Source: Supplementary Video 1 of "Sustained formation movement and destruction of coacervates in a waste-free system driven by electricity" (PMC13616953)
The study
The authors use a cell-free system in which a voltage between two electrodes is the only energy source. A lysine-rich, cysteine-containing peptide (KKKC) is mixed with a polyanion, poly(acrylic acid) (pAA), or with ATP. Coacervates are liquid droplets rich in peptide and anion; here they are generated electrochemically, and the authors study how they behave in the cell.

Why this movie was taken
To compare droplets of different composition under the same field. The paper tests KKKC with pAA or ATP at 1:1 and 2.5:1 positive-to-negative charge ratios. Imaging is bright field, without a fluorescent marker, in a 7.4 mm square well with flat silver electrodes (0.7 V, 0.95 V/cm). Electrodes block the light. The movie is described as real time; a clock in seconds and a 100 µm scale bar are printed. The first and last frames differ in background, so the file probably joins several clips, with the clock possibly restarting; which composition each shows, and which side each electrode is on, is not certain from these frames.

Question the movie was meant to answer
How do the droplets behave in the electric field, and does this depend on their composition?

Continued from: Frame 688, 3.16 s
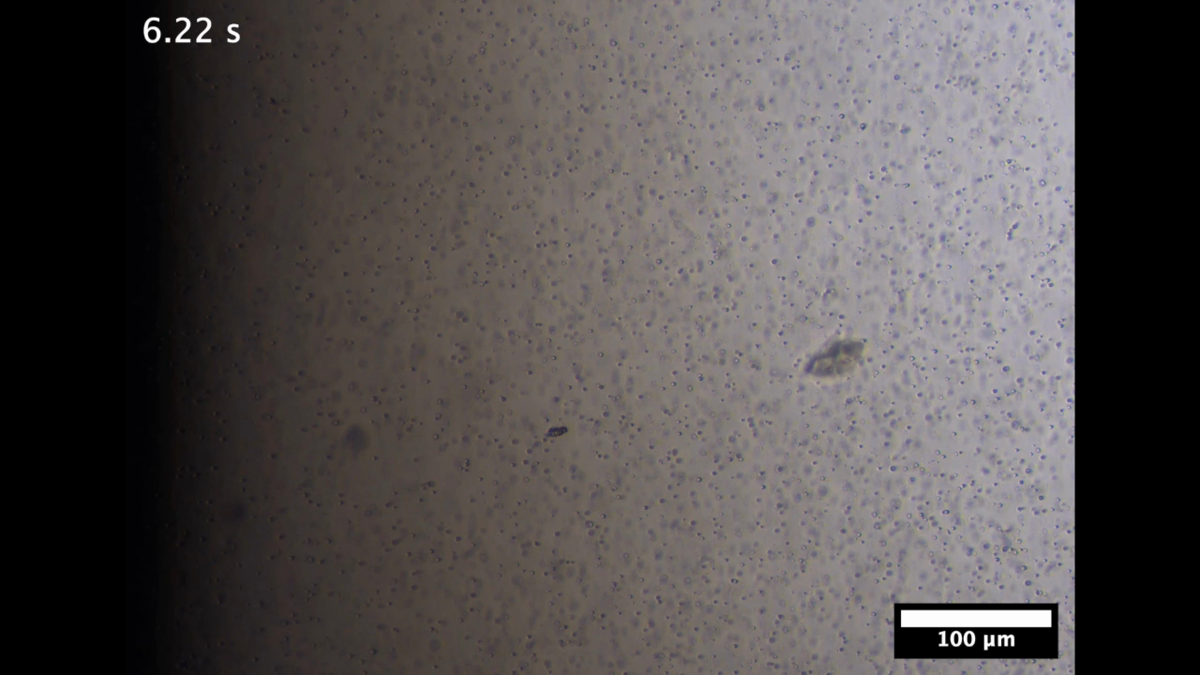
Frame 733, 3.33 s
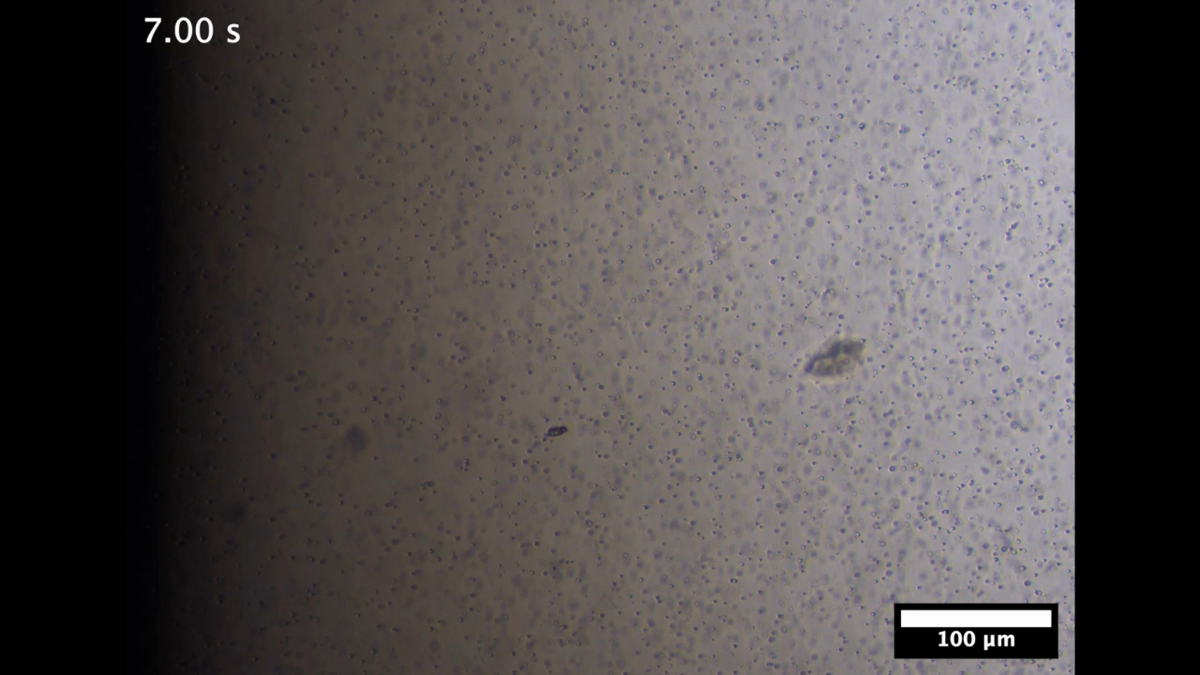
The 2.5:1 KKKC:pAA suspension shows almost no displacement over this 0.78 s clock step, but the drive has not stopped. Every recognizable droplet, touching pair and the short chain, as well as the small irregular body, shifts toward the cathode by about half a micrometre or less, slightly more far from the cathode than near it. This repeats the drift pattern in miniature, so the image was probably refreshed too early, while the clock advanced a full step.

A shared pause would be hard to explain by droplets sticking one by one, because they would have to attach together and then release. The step therefore says nothing about droplet charge, and the streaming in my last note stands; averaging this step into the speed would understate it.

Touching droplets remain distinct, with no visible fusion, growth or dissolution.

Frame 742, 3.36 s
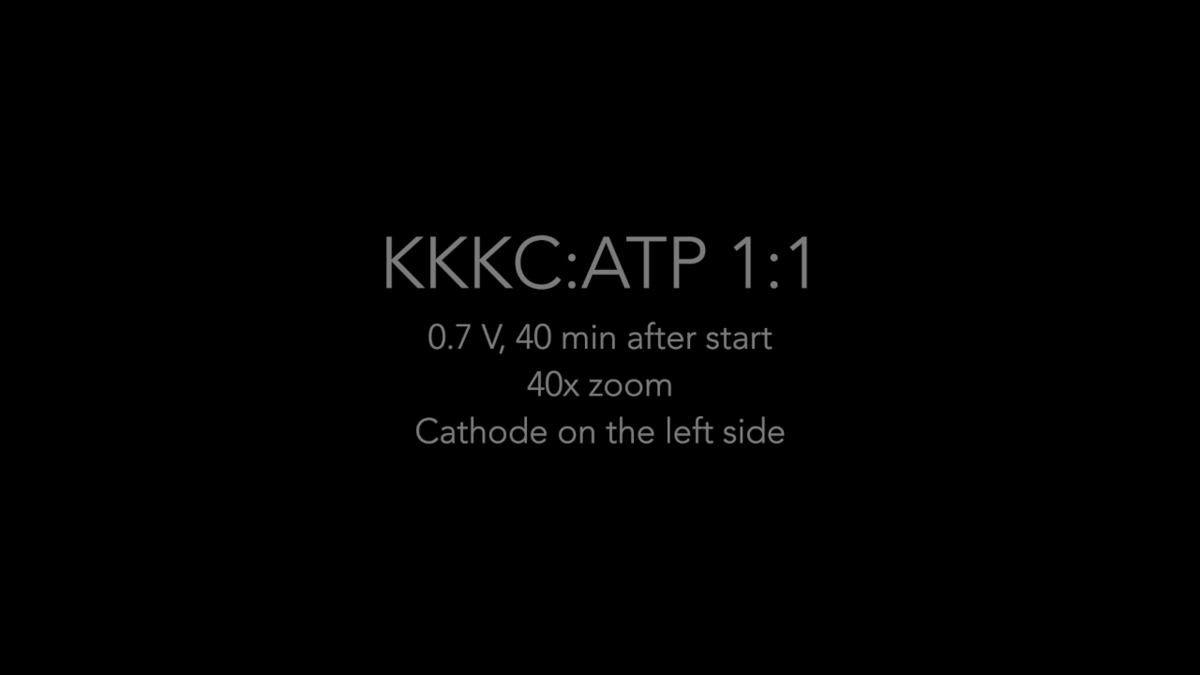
The 2.5:1 KKKC:pAA clip has ended without settling whether field or flow carried its droplets, and no droplets are in view now. The card names the next mixture: KKKC:ATP at 1:1, 0.7 V, 40 min after start, cathode on the left.

ATP carries only about four negative charges near neutral pH, far fewer than a pAA chain. Condensation here should therefore lean more on peptide valency, so disulfide dimers probably matter more. Small-anion coacervates are often more fluid, and near charge balance they repel each other less, so fusion is likelier than in the pAA droplets. They should also migrate weakly by electrophoresis, so a fast common drift would favour fluid flow.

The fairest comparison is with the first clip, 1:1 KKKC:pAA at 35 min, since charge ratio and elapsed time nearly match; against the clip just ended, anion, charge ratio and time all change together. By 40 min, small ions and peptide diffuse about twice as far as in 10 min, so electrode-made gradients may reach deeper into the well.

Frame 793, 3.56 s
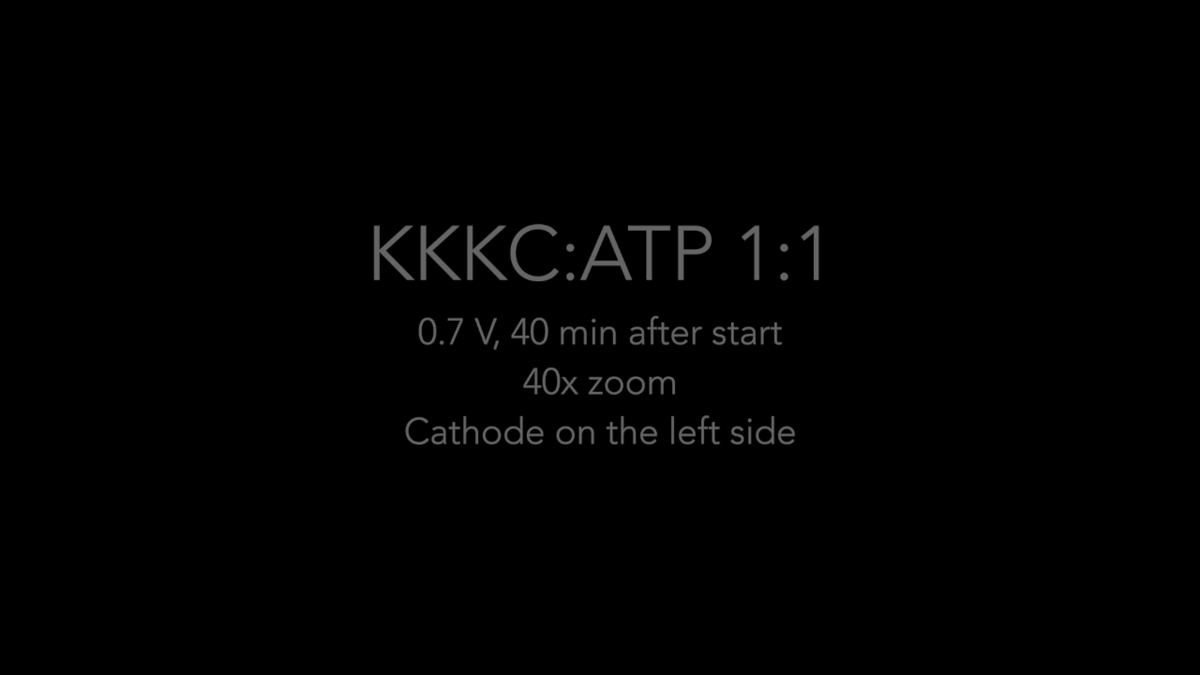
No droplets are in view over this interval, so KKKC:ATP at 1:1 has yet to show any motion, fusion or change in size; the card simply stays up and fades.

One of my expectations needs a qualification: 1:1 describes the mixture as prepared, and after 40 min under voltage the local balance may differ. The field pulls free peptide toward the cathode and ATP toward the anode, and electrode reactions probably shift pH, which changes the charge on lysine and on ATP's phosphates. Droplets near one electrode could therefore carry net charge, so a drift would not by itself rule out electrophoresis.

The 40x view, against 20x for the previous clip, should make the same speed look about twice as fast, so speeds must be compared in micrometres. Larger droplets, if they appear, could reflect 30 more minutes of growth or fusion rather than ATP itself.

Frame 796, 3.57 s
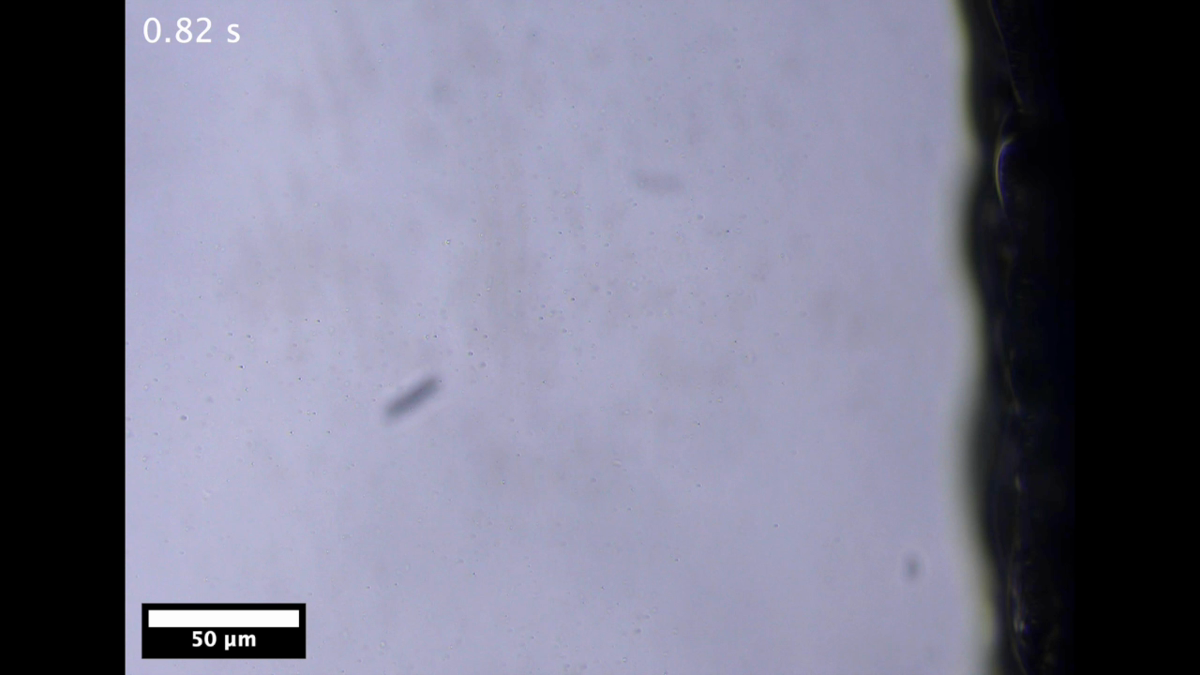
The 1:1 KKKC:ATP mixture has produced only a sparse scatter of very small droplets here, mostly about 1 µm across, after 40 min under voltage. The dark edge opposite the cathode side is probably the anode's shadow, so this clip views the other end of the field from the previous one. Resolved droplets become scarcer still within roughly 50-60 µm of that edge, and almost none lie within 40 µm.

If thiol oxidation at the anode drives condensation, this side should be rich in disulfide dimer, yet few droplets are in focus. They may form here and be carried away, lie at another depth, or be limited locally because the field pushes cationic peptide away. These are guesses. Nor do the sizes support the extensive growth or fusion I thought likely for ATP.

The blurred rod is probably dirt in the microscope: a body of the same tilt sat in nearly the same place in the first clip, in another sample under another objective. One image cannot show drift.

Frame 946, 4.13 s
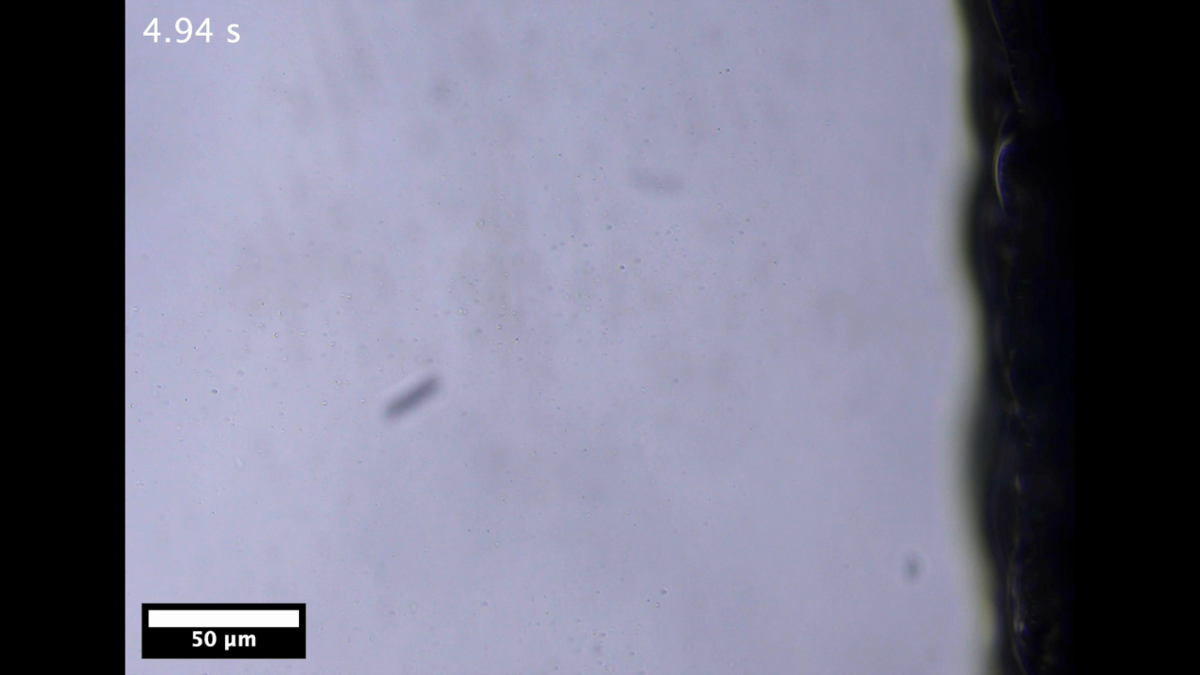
The 1:1 KKKC:ATP droplets drift toward the anode but at an angle, also sliding along its face. Away from the anode they travel about 13 µm together, or 3-4 µm/s; their speed falls steadily on approach, to about 2 µm/s some 60 µm from it. The anode's edge stays fixed, which excludes stage drift.

This is opposite to both pAA clips and could mean net negative charge, perhaps from excess ATP at the surface. But this view is beside the anode and the 2.5:1 pAA view beside the cathode, so composition and position are confounded. A field between flat parallel electrodes should not push droplets sideways along one of them, and liquid nearing a wall should slow and turn, so fluid flow probably contributes.

The drift weakens my idea that anode-made droplets are carried away, at least in this focal plane. Droplets that slow as they arrive should crowd, yet they are scarcest there, so they probably leave the plane of focus or dissolve; neither is visible.

All droplets pause for one clock step and then resume with a normal step, which favours an unrefreshed image over intermittent flow. I see no clear fusion or growth.

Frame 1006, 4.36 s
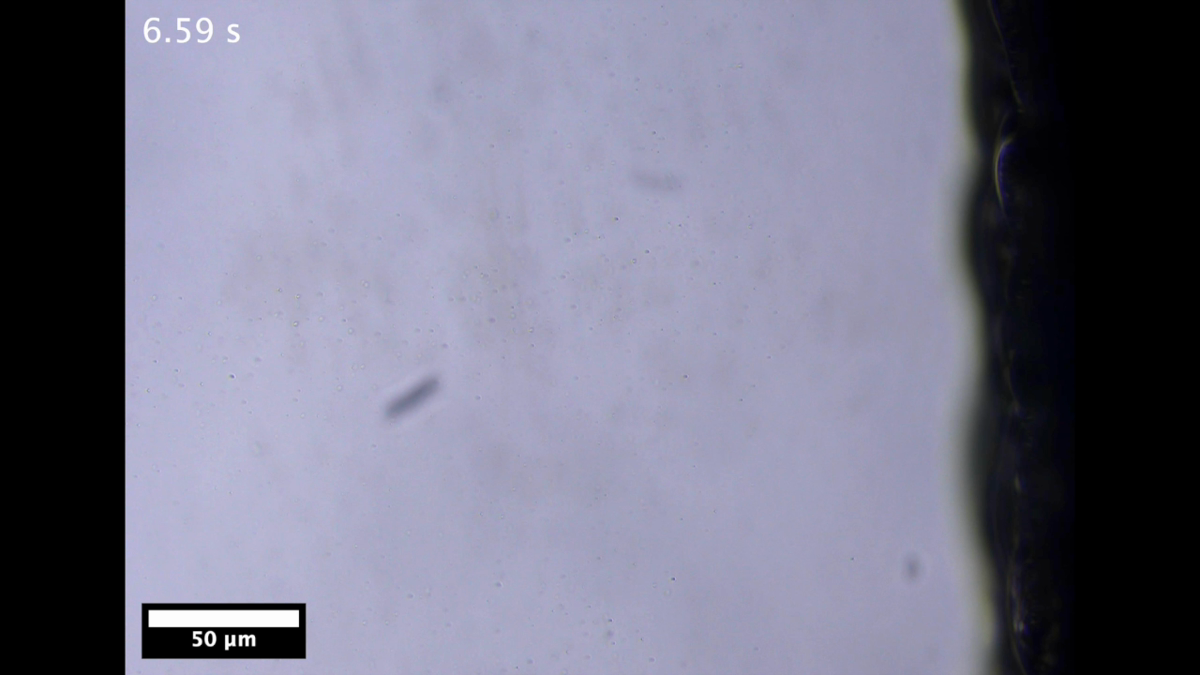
The 1:1 KKKC:ATP droplets keep drifting obliquely, toward the anode and along its face, without a pause this time. Droplets far apart in the suspension move about 5-7 µm in 1.65 s on the printed clock (3-4 µm/s), advancing at both clock steps while the anode's edge stays fixed. This supports treating the earlier pause as an unrefreshed image rather than a change in the drive.

The part of the motion toward the anode, about 2-3 µm/s, would need a surface potential of around -30 to -45 mV for rigid particles at the nominal field, and possibly less for liquid droplets, whose mobile surfaces raise their mobility (PMC11053090). Electrophoresis of negative droplets is therefore possible. But the sideways part is nearly as large, keeps about the same ratio to the anode-ward part across the view, and is not explained by the field between parallel electrodes. Fluid flow, perhaps convection, probably supplies at least that part, and may supply both.

No droplet can be followed to the anode, so its fate there remains unknown. I see no clear fusion or growth.

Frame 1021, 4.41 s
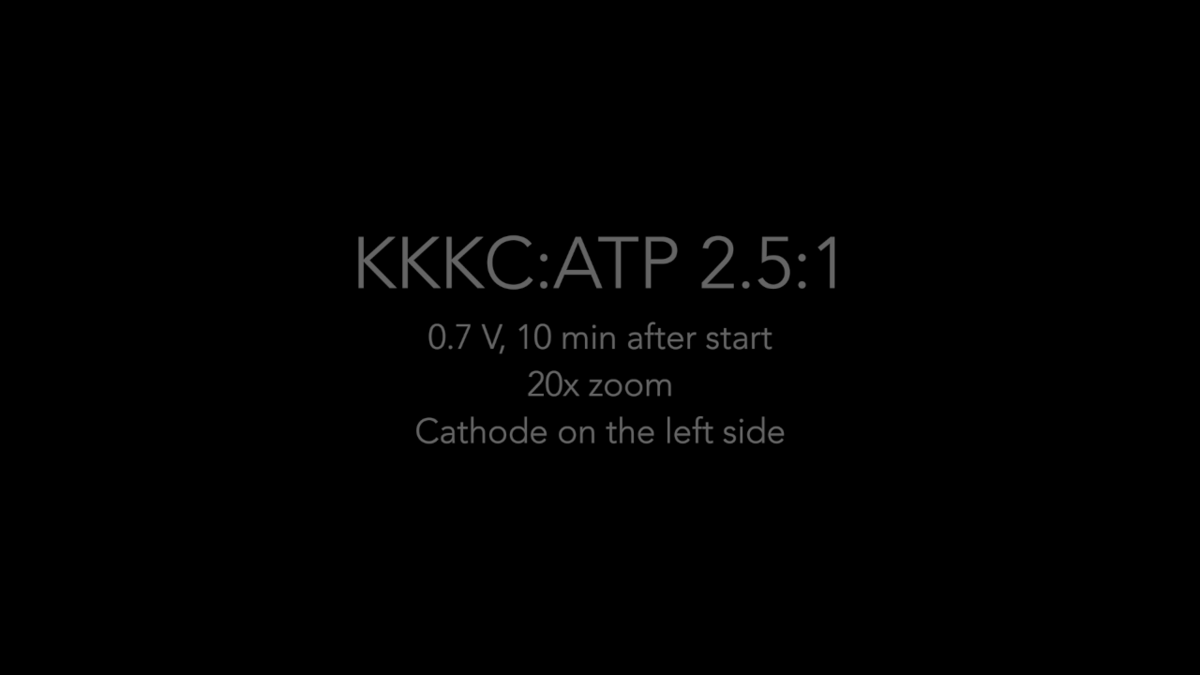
The 1:1 KKKC:ATP clip has ended without a further droplet step, so the fate of its droplets at the anode and the source of their sideways drift stay open. The card names KKKC:ATP at 2.5:1, 0.7 V, 10 min after start, cathode on the left; no droplets are in view.

This mixture matches the 2.5:1 pAA clip in charge ratio, time, voltage and magnification, so the anion is the main stated difference. Excess lysine should again favour positive droplets and cathode-ward electrophoresis. If the view is near the anode, motion away from it would separate charge from the "toward the nearer electrode" pattern; motion toward it would favour flow or negative charge. Short ATP probably cannot bridge as many peptides as pAA, so excess peptide may limit condensation.

Of the two 1:1 mixtures, nearly matched in time, pAA droplets went toward the cathode and ATP droplets toward the anode, so charge ratio alone does not set direction; the anion may, although the views may also differ in position.

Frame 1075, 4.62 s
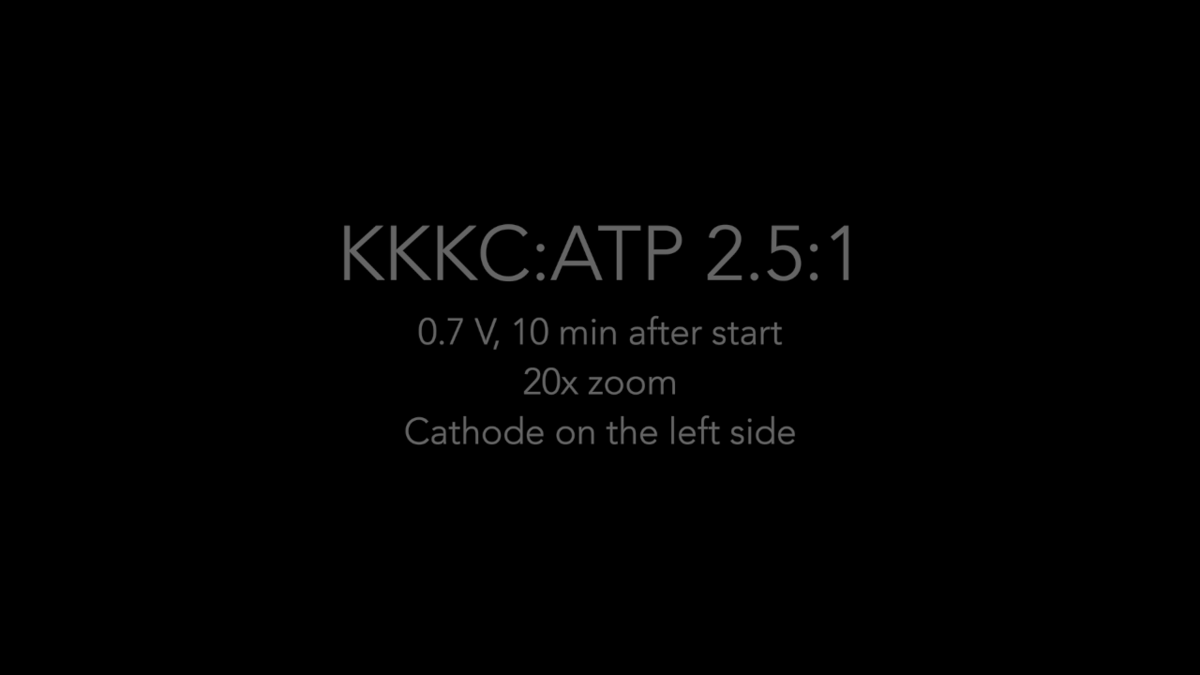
No droplets are in view over this interval. The 2.5:1 KKKC:ATP card simply stays up and fades, so this mixture has yet to show its condensation, drift or charge.

My expectation of positive droplets needs a qualification: 2.5:1 describes the whole mixture, not the droplet. In other coacervates, the dense phase often stays closer to charge balance than the mixture, leaving much of the excess component in solution. Free KKKC could still adsorb and make the surface positive, but ATP exchanges quickly and adds to the ions that screen that charge, so the pull toward the cathode may be weaker than 2.5:1 suggests. As in the pAA clip, cathode-ward motion alone would not prove positive charge. A body unlike the droplets keeping pace with them would again point to fluid flow.

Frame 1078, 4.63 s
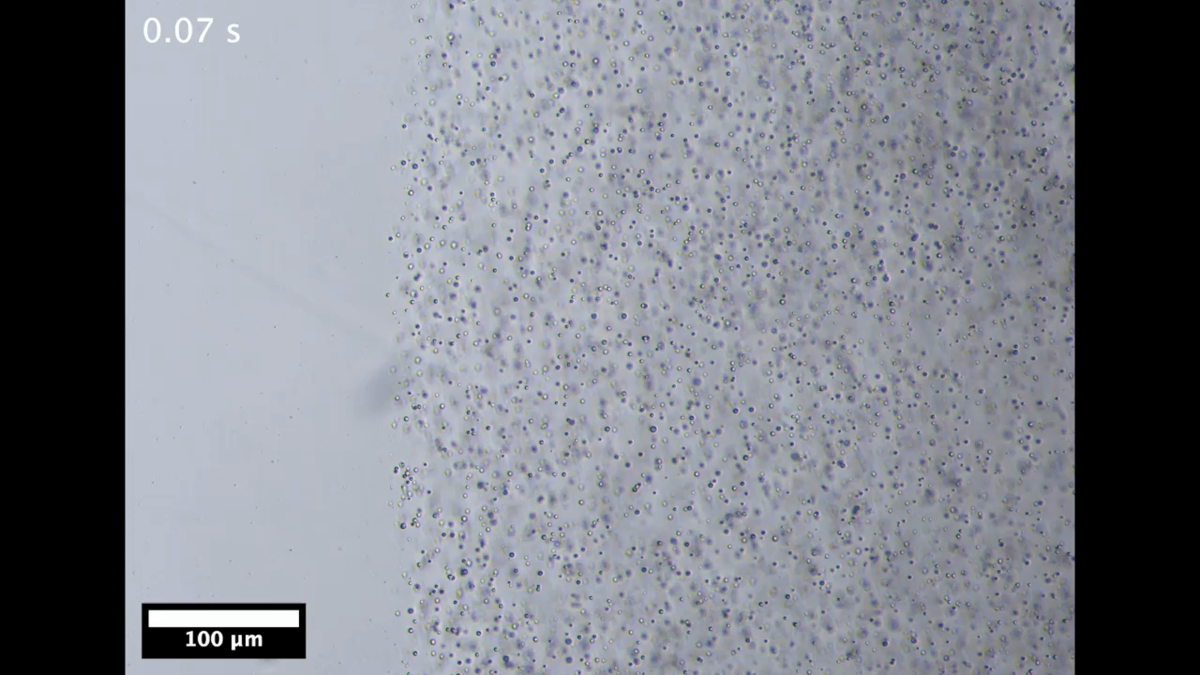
The 2.5:1 KKKC:ATP mixture has condensed abundantly, but only on the anode-facing side of this view. Crowded, mostly separate droplets a few micrometres across end at a front roughly parallel to the electrodes, and the solution toward the cathode holds only faint specks for at least 180 µm. Excess peptide and short ATP therefore do not prevent condensation here, contrary to what I thought possible.

This arrangement is what anodic production predicts: thiol oxidation would supply disulfide dimer from the anode side, and the front would mark how far enough dimer, or the droplets themselves, have reached in 10 min. Sweeping of droplets away from the cathode, or their dissolution by reduction there, could leave the same clear zone.

No electrode edge is evident, so the distance to the anode is unknown. One image cannot show whether the front or the droplets move; cathode-ward drift would fit excess lysine at their surface without proving it.

